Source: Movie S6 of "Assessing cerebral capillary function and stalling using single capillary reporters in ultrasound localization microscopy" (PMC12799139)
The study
The authors inject microbubbles into the blood of isoflurane-anaesthetised C57BL/6 mice, image the brain by ultrasound through intact skin and skull, and track single microbubbles to study capillary flow. Some mice receive intraperitoneal LPS (2 mg/kg) to cause inflammation.

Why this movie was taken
It compares two versions of a filter (SVD) that removes tissue signal, computed on short or long runs of frames (long: 6,000 frames, 6 s), for one microbubble track in an LPS animal. Greyscale is ultrasound signal; filtering is meant to leave blood and microbubble signal. The wide view is labelled LPS, with a clock in seconds starting at 2.00 s. Later a box marks a region, apparently the one enlarged in two insets, "short ensemble" (top) and "long ensemble" (bottom), and a plot shows velocity (mm/s) against time. The red dots probably mark the tracked microbubble and its current point on the plot. Acquisition was about 1,000 frames per second, so playback is probably slowed. Scale bar length and time after LPS are not stated.

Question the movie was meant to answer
How does the length of the filtered run affect what can be seen of a single microbubble over time?

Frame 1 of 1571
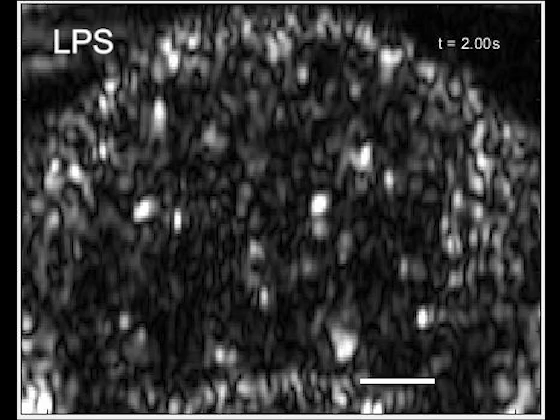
The brain of this anaesthetised mouse is being perfused with blood carrying gas microbubbles, which are about as small as red cells, stay inside vessels and scatter ultrasound strongly, so each one can report the flow in its own vessel. Arterioles feed a dense capillary mesh that drains into venules. In healthy brain, blood generally moves at several mm/s or more in the larger vessels and around 1 mm/s or less in capillaries, where cells pass in single file and can briefly plug the lumen. In other work, systemic LPS activates endothelium and makes neutrophils stiffer and stickier, which favours such stalls.

A stalled bubble moves little more than the tissue around it, so a filter that removes tissue may remove the bubble too. The movie tests whether a longer run of frames preserves it.

At 2.00 s, compact bright echoes lie scattered through the domed brain section, probably coronal; many are likely single bubbles or small groups, each blurred far beyond its true size. The brain is therefore still perfused, but weaker speckle and the crowded signal along its dorsolateral margin and base cannot be assigned to individual bubbles. One frame cannot separate flowing from stalled bubbles, or show an LPS effect.

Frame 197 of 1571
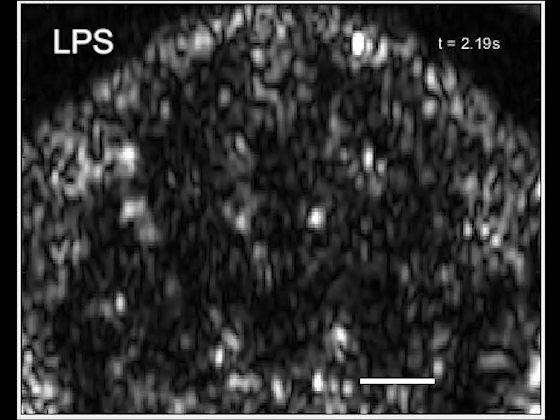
Blood is moving at very different speeds in different vessels of this LPS-treated brain. Along the lateral cortex, echoes are largely replaced between samples about 0.03 s apart, which suggests bubbles crossing faster vessels, although overlapping bubbles and residual noise flicker in the same way. Deeper in the brain, a few bubbles persist. The one near the midline creeps ventrally by roughly a sixth of the scale bar in 0.19 s, and another in the opposite hemisphere drifts slowly outward before its echo weakens and spreads. Such slow, continuous movement fits capillary-like transit, but a larger vessel running partly across the imaging plane could look the same.

Another deep bubble, on the side away from that outward drifter, barely moves from 2.00 to about 2.13 s, then fades and is no longer distinct by 2.19 s. It may be held up and lost to the filter, or it may have left the plane or collapsed. Persistence alone does not prove a stall, and without a control none of this can be attributed to LPS.

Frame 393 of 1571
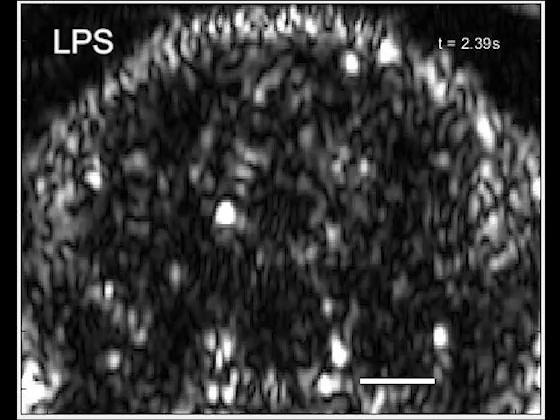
One deep bubble, beside the midline, slows markedly while travelling ventrally. It covers about 0.15 of the scale bar in each of the two steps from 2.22 to 2.29 s, then only about 0.04 to 0.08 per similar step to 2.39 s. It may be passing into a narrower or more resistant segment, or its vessel may be turning across the plane. Its echo brightens sharply by 2.29 s, probably because it nears the centre of the ultrasound slice, though a second bubble could add signal. It has slowed, but a stall is not yet shown.

In dorsal cortex, two neighbouring bubbles behave differently: one sinks steadily by about a quarter of the scale bar, while the other hardly moves from 2.26 s. Neighbouring vessels may therefore carry very different flow. The midline creeper dims and stretches by 2.26 s and can no longer be followed securely. The dorsal margin's brightening at 2.39 s may be residual tissue motion rather than increased cortical perfusion.

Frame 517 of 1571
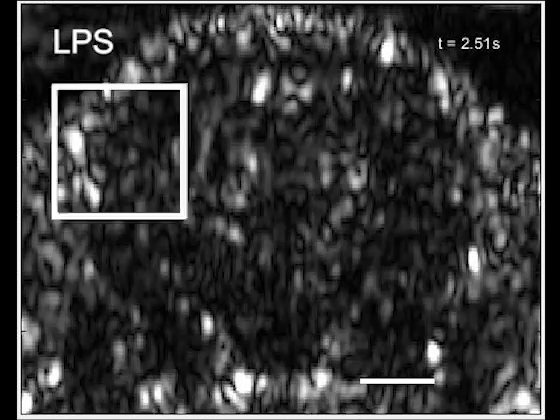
The slowed deep bubble beside the midline has not stalled. It creeps ventrally by another sixth of the scale bar from 2.39 to 2.47 s, so its vessel is still being perfused. It stays bright until about 2.49 s and fades within roughly 10 ms; by 2.52 s a weaker compact echo lies slightly further ventral on the same line. The bubble may have dipped out of the imaging plane and returned dimmer, though a second bubble following the same vessel would look alike.

The two dorsal bubbles still differ. One keeps sinking and dims by 2.51 s. Its near-stationary neighbour is lost at 2.47 to 2.49 s, and a bright echo is back close to its place at 2.51 s. This could be a held bubble intermittently suppressed with the tissue, or a second bubble following the same vessel.

The box at 2.51 s selects lateral cortex, where one echo has stayed at nearly the same place since about 2.41 s, an exception to the fast turnover around it. A very slow or stalled bubble would look like this, but so would residual tissue signal.

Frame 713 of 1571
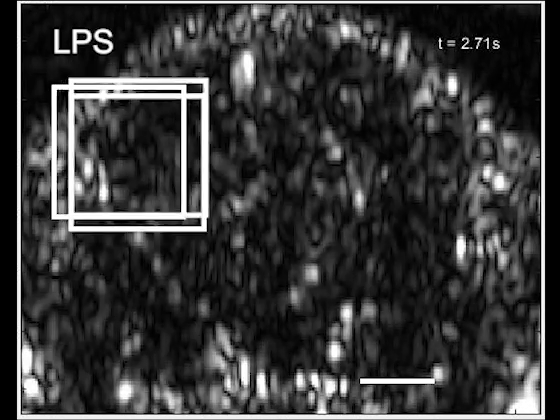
At least one dorsal cortical bubble has now nearly halted. This bubble, the one that had been sinking, moves ventrally by about a fifth of the scale bar from 2.51 to 2.61 s, in shrinking steps, then stays put until 2.67 s and is gone at 2.71 s. That fits a bubble briefly held in a narrow or obstructed segment, although a turn across the imaging plane could look similar. Its loss may be filtering, exit or collapse.

The deep vessel beside the midline still seems perfused: the weaker echo that took up its line creeps ventrally by about a tenth of the scale bar from 2.52 to 2.61 s, flickering as it goes, then fades. Its direction matches the earlier bubble's, but its identity is uncertain.

In the boxed lateral cortex, a compact echo appears ventromedial to the older one, which persists as a weaker streak, so a second bubble is likelier than a jump. The newcomer holds its place from 2.54 to 2.61 s, then breaks into shifting patches. A slow bubble sinking into residual tissue signal would do this, as would overlapping bubbles.

Near the brain base, another bubble barely moves from 2.61 to 2.71 s. Such pauses remain too short to establish stalls or implicate LPS.

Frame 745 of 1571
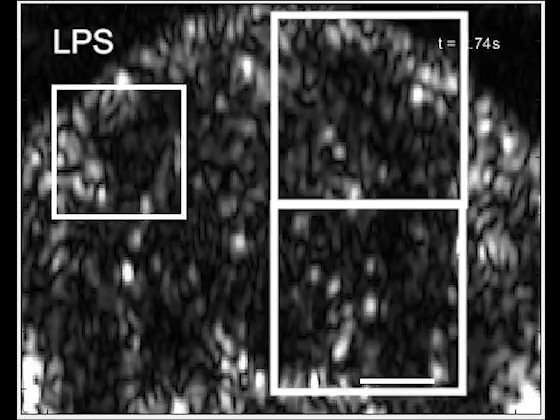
Slow bubbles still occupy the brain beneath the boxed cortex, though 0.03 s is too brief to tell slow flow from a stall: at 1 mm/s a capillary bubble would travel only about 0.03 mm. One bubble deep and medial to the box holds its place while its echo brightens and becomes more compact, probably as it nears the centre of the ultrasound slice. Ventrolateral to it, a bright echo appears abruptly within 2.71 s and then barely moves. A bubble may have crossed into the plane, or the filter may have begun to retain it.

By 2.74 s, this echo and two fainter ones stretching up to the ventral edge of the box form an oblique row. They could share a vessel, but alignment alone does not show that.

The lateral cortical echoes change shape but stay in the same area, leaving slow bubbles and residual tissue signal equally plausible. The inset frames still show only the wide view, so the two filters cannot yet be compared.

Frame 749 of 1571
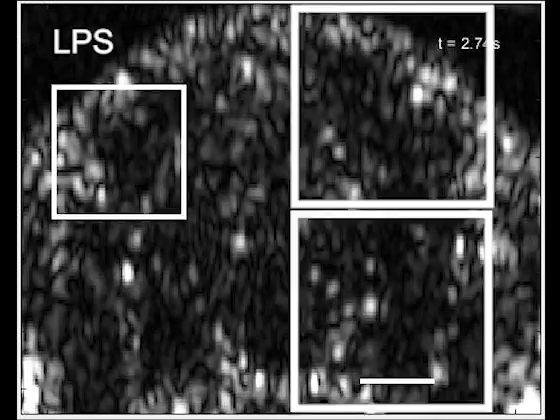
Blood flow in the brain shows no clear change over these roughly 4 ms (the clock still reads 2.74 s). A capillary bubble at about 1 mm/s would advance only about 4 µm, far less than the blur of its echo, so bubbles that hold their place here, including the deep one medial to the boxed cortex and the bright member of the oblique row beneath it, could be flowing slowly or stalled.

In the opposite hemisphere, a deep elongated echo shortens into a compact spot with a fainter, patchy tail. The spot's centre moves only slightly, while the bright bubble dorsal to it stays put. Two or more closely spaced bubbles probably overlap there, so that tiny relative movements change how their echoes add; residual noise could do the same. This is not evidence of one bubble travelling along the streak. The filter comparison has not yet begun.

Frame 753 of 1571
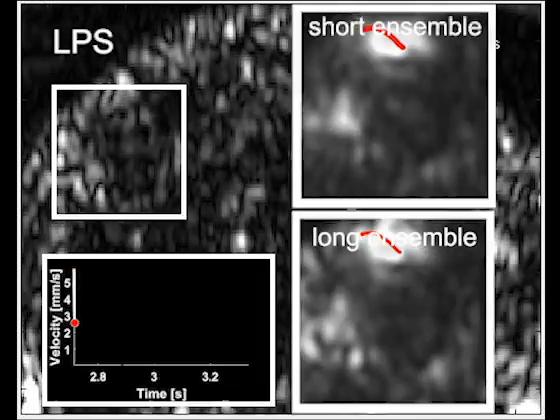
A single microbubble is carried through a cortical vessel at about 2.6 mm/s at the start of its velocity trace, near 2.7 s. That is brisk for a capillary, where about 1 mm/s or less is typical, so the bubble may be in a small arteriole or venule, or entering the capillary bed from one; one value cannot decide. Both insets show a strong echo near the dorsal edge of the boxed cortex, overlain by a marked path that bends ventromedially and suggests a curving vessel. Its direction of travel is not yet shown.

Both filters retain this moving bubble. They differ more in lateral cortex, where the long ensemble shows several distinct echoes and the short one mainly a single patch. The longer run may preserve slow bubbles there, but it may also leave more tissue signal or be displayed differently.

In the opposite hemisphere, the shortened echo lengthens again by 2.75 s, supporting overlap or noise rather than travel.

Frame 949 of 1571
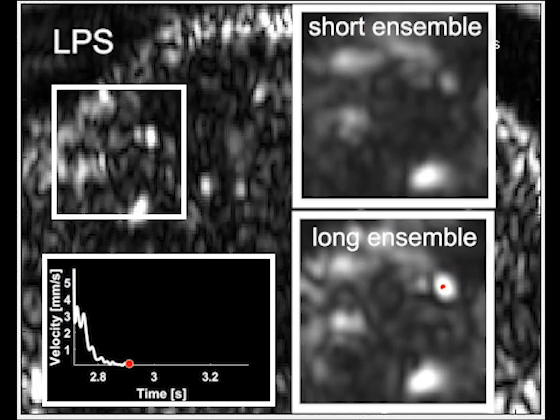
The tracked bubble is carried ventromedially into the cortex and nearly stops, as expected if it passes from a small arteriole into a capillary. Slowing makes a venule less likely, since venules usually widen downstream. Its plotted speed fluctuates around 2.5 to 3.5 mm/s, falls to about 1 mm/s by 2.78 s and is close to zero from about 2.84 to 2.91 s. These values may be too low: it covers about a quarter of the scale bar in 25 ms on arrival, and a section this wide suggests a bar near 1 mm, hence roughly 10 mm/s. The slowing does not depend on that scale. Plugging by a blood cell, a narrow lumen or lost driving pressure could hold it; no leukocyte is visible. A turn across the plane or a pulsatile pause is not yet excluded.

Both filters retain the bubble as it moves. The short ensemble's track breaks from about 2.81 to 2.83 s while its echo is still bright, resumes briefly as that echo dims to about half, and is lost by 2.89 s. The long ensemble keeps the echo bright and tracked in the same place, so this loss reflects filtering, not collapse or exit. A separate bubble appears ventrally under both, suggesting continuing perfusion nearby.

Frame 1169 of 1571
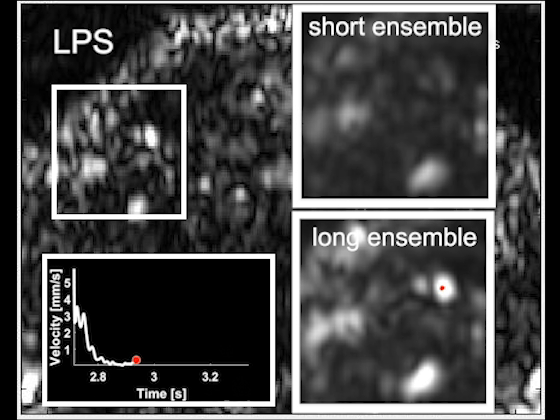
The tracked bubble is still held in its vessel about 25 ms later. It stays in place while its speed rises only from near zero to about 0.3 mm/s at 2.93 to 2.94 s. At that speed it would move less than 10 µm, so this may be slight rocking against whatever holds it, or localisation error, rather than release. Playback then pauses here, so the long display does not lengthen the stall. The slow phase since about 2.85 s still lasts less than one heartbeat at typical anaesthetised mouse rates (roughly 100 to 150 ms), so a pulsatile pause remains possible.

The short ensemble now loses this bubble's echo almost completely, while the long ensemble keeps it bright. The ventral bubble also barely moves and dims in the short ensemble alone, probably because it too has slowed enough to resemble tissue. Its presence is therefore weaker evidence of continuing perfusion nearby than I suggested.

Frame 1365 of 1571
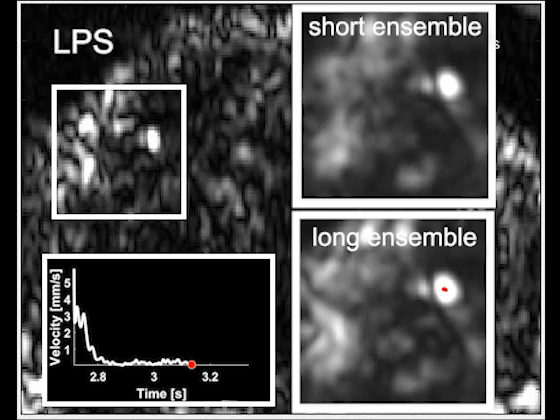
The tracked bubble stays almost in place for about another 0.2 s, to roughly 3.13 s, bringing its slow phase to about 0.3 s, or two to three heartbeats at the typical rates given earlier. A pulsatile pause is therefore now unlikely. A turn across the plane is also less likely, because a bubble still moving at its entry speed should have left the slice. Its plotted speed stays below about 0.4 mm/s in small rises. It shifts slightly laterally and back around 3.06 s, by a few hundredths of the scale bar, so it may be rocking in its vessel, or the tissue or the localisation may have moved. What holds it remains unseen.

The long ensemble keeps it bright throughout. The short ensemble partly recovers it near 2.98 s, loses it again by about 3.02 s, then shows it strongly from about 3.045 s, before any clear release and without any lasting rise in plotted speed. Slow motion alone therefore does not decide whether the short filter keeps it; the slight sideways shift, or a new filter window, could explain the recovery.

The ventral echo now waxes and wanes under both filters, so filtering alone cannot explain its changes; successive bubbles or movement through the plane could.

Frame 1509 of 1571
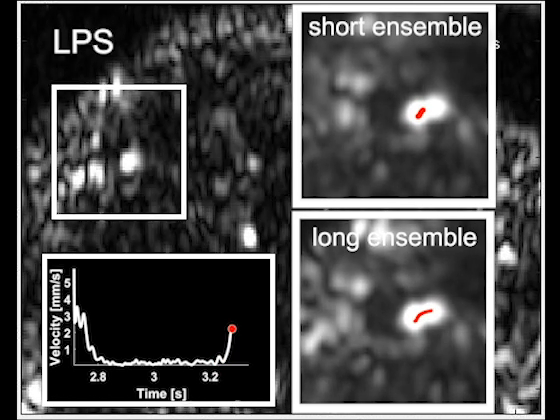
The bubble's pause was transient. From about 3.13 s it creeps medially and then ventrally, by about a tenth of the scale bar by 3.23 s, so slow passage through a capillary is now a real alternative to a complete stall. It then appears to leave ventrolaterally, its plotted speed rising from about 0.5 mm/s near 3.25 s to about 2.1 mm/s at 3.28 s. The slow phase lasted about 0.45 s, from 2.80 s. A blood cell yielding, the bubble squeezing through, a pressure shift or arrival in a faster outflow vessel would fit.

It entered heading ventromedially, so leaving laterally suggests a bend or branch, but the link is inferred. In the less smoothed wide view, a faint lateral companion brightens until two lobes are almost equal; both fade for about 10 ms, and one compact echo then appears ventrolaterally. The companion had kept a fixed offset through the slow phase, which favours a side echo of the same bubble, but a second bubble could contribute to the apparent jump.

The long ensemble bridges this gap and tracks throughout. The short one shows a strong echo but resumes tracking only at about 3.26 s, so visibility alone was not enough. It records an arrival, a brief slow piece and a departure, with most of the pause missing.

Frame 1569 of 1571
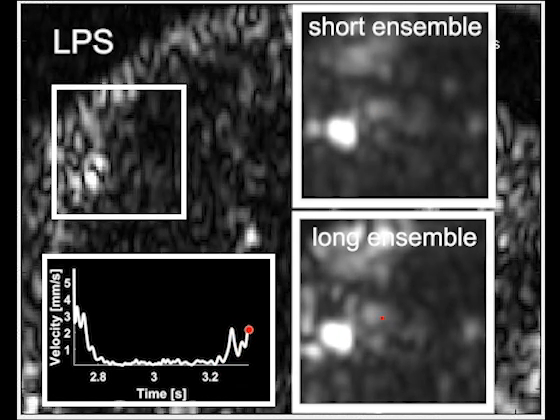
A bubble keeps moving away from the pause site, so the vessel on this path is carrying flow. Its compact echo advances laterally without another break in both the insets and the wide view, which makes the departure itself secure even if its link to the held bubble is not. From 3.28 to about 3.30 s the plotted speed falls from about 2.1 to 0.7 mm/s as the path turns from ventrolateral to nearly lateral, then runs at about 1.2 to 1.5 mm/s. A bend or tilt of the vessel could explain the dip. These values look capillary-like, but the bubble covers about a sixth of the scale bar in 35 ms; with a bar near 1 mm that is roughly 5 mm/s, as in a larger outflow vessel such as a small venule.

The bubble then fades under both filters while moving and is almost gone by 3.34 s. This points to exit from the imaging plane or loss of gas rather than filtering, and makes the final rise to about 2 mm/s less reliable. A separate echo brightens ventrolaterally under both.

Only the long ensemble records arrival, slow phase and departure as one track; losing the slow phase would make capillary flow look faster. Without a control, one bubble cannot link this pause to LPS.

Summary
Arterioles feed narrow brain capillaries that blood cells can briefly plug, and each microbubble reports flow in its own vessel. From 2.00 to 2.74 s, echoes across this LPS-treated brain turned over rapidly, crept or paused, so perfusion was probably uneven, although overlap and residual tissue signal could mimic some of this. One cortical bubble was then followed. It travelled ventromedially at a plotted 2.5 to 3.5 mm/s, slowed to about 1 mm/s by 2.78 s and stayed below about 0.5 mm/s from 2.80 to 3.25 s, longer than a typical heartbeat, while drifting ventrally by about a sixth of the scale bar. A track then left ventrolaterally, peaking near 2.1 mm/s, ran at about 1.2 to 1.5 mm/s and faded by 3.34 s. A brief stall or a slow capillary transit between a feeding arteriole and a venule would both fit. The plotted speeds are several times lower than the displacement implies if the bar is near 1 mm, so only their relative changes are secure. The obstruction was never seen, and no control links it to LPS.

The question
The movie answers this clearly for one track, and only partly in general. Both filters retain the bubble while it arrives (frame 753). As it slows, the short ensemble's track breaks, resumes briefly and is lost by 2.89 s, and its echo is almost erased by 2.93 s (frames 949 and 1169), while the long ensemble keeps it bright. The short-filter echo partly returns near 2.98 s, is lost again by 3.02 s and is strong from 3.045 s although the bubble is still slow (frame 1365); tracking resumes only at about 3.26 s (frame 1509). The long filter therefore gives one continuous track of arrival, slow phase and departure; the short filter leaves three pieces, misses most of the slow phase and would overestimate speed. The paper's Movie S3 points the same way for another microbubble: at 0.45 s its echo is nearly absent with 1,000 frames and grows clearer up to 6,000. Neither shows how often this matters, or whether longer runs retain more tissue signal.

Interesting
1. The bubble decelerated over several tens of milliseconds, then crept instead of stopping dead. It may have wedged progressively, joined a slow column of cells, or simply be crossing a capillary. The pause is far shorter than the stalls of at least about 27 s counted by optical imaging after the same LPS dose (PMC11249390). Confidence is moderate, because smoothing or out-of-plane motion could contribute. Two-photon imaging of plasma and labelled leukocytes in the same capillary could distinguish these.

2. The track entered ventromedially but left laterally, so the pause may lie at a bend or branch where flow redistributes. Confidence is low, because in the wide view the held echo fades for about 10 ms before the departing one appears, so two bubbles could have been joined. Mapping many bubbles through this site, ideally in 3D, would reveal the vessel's shape and whether stalls recur there.

3. The short filter recovered the bubble while it was still slow, as it shifted slightly sideways. A small rocking motion may be enough to separate a held bubble from tissue, or the filter window may have changed. Confidence is low. Refiltering the same data with shifted windows, and ECG with a fixed scatterer as reference, would separate these; saline-treated mice would show whether LPS matters.

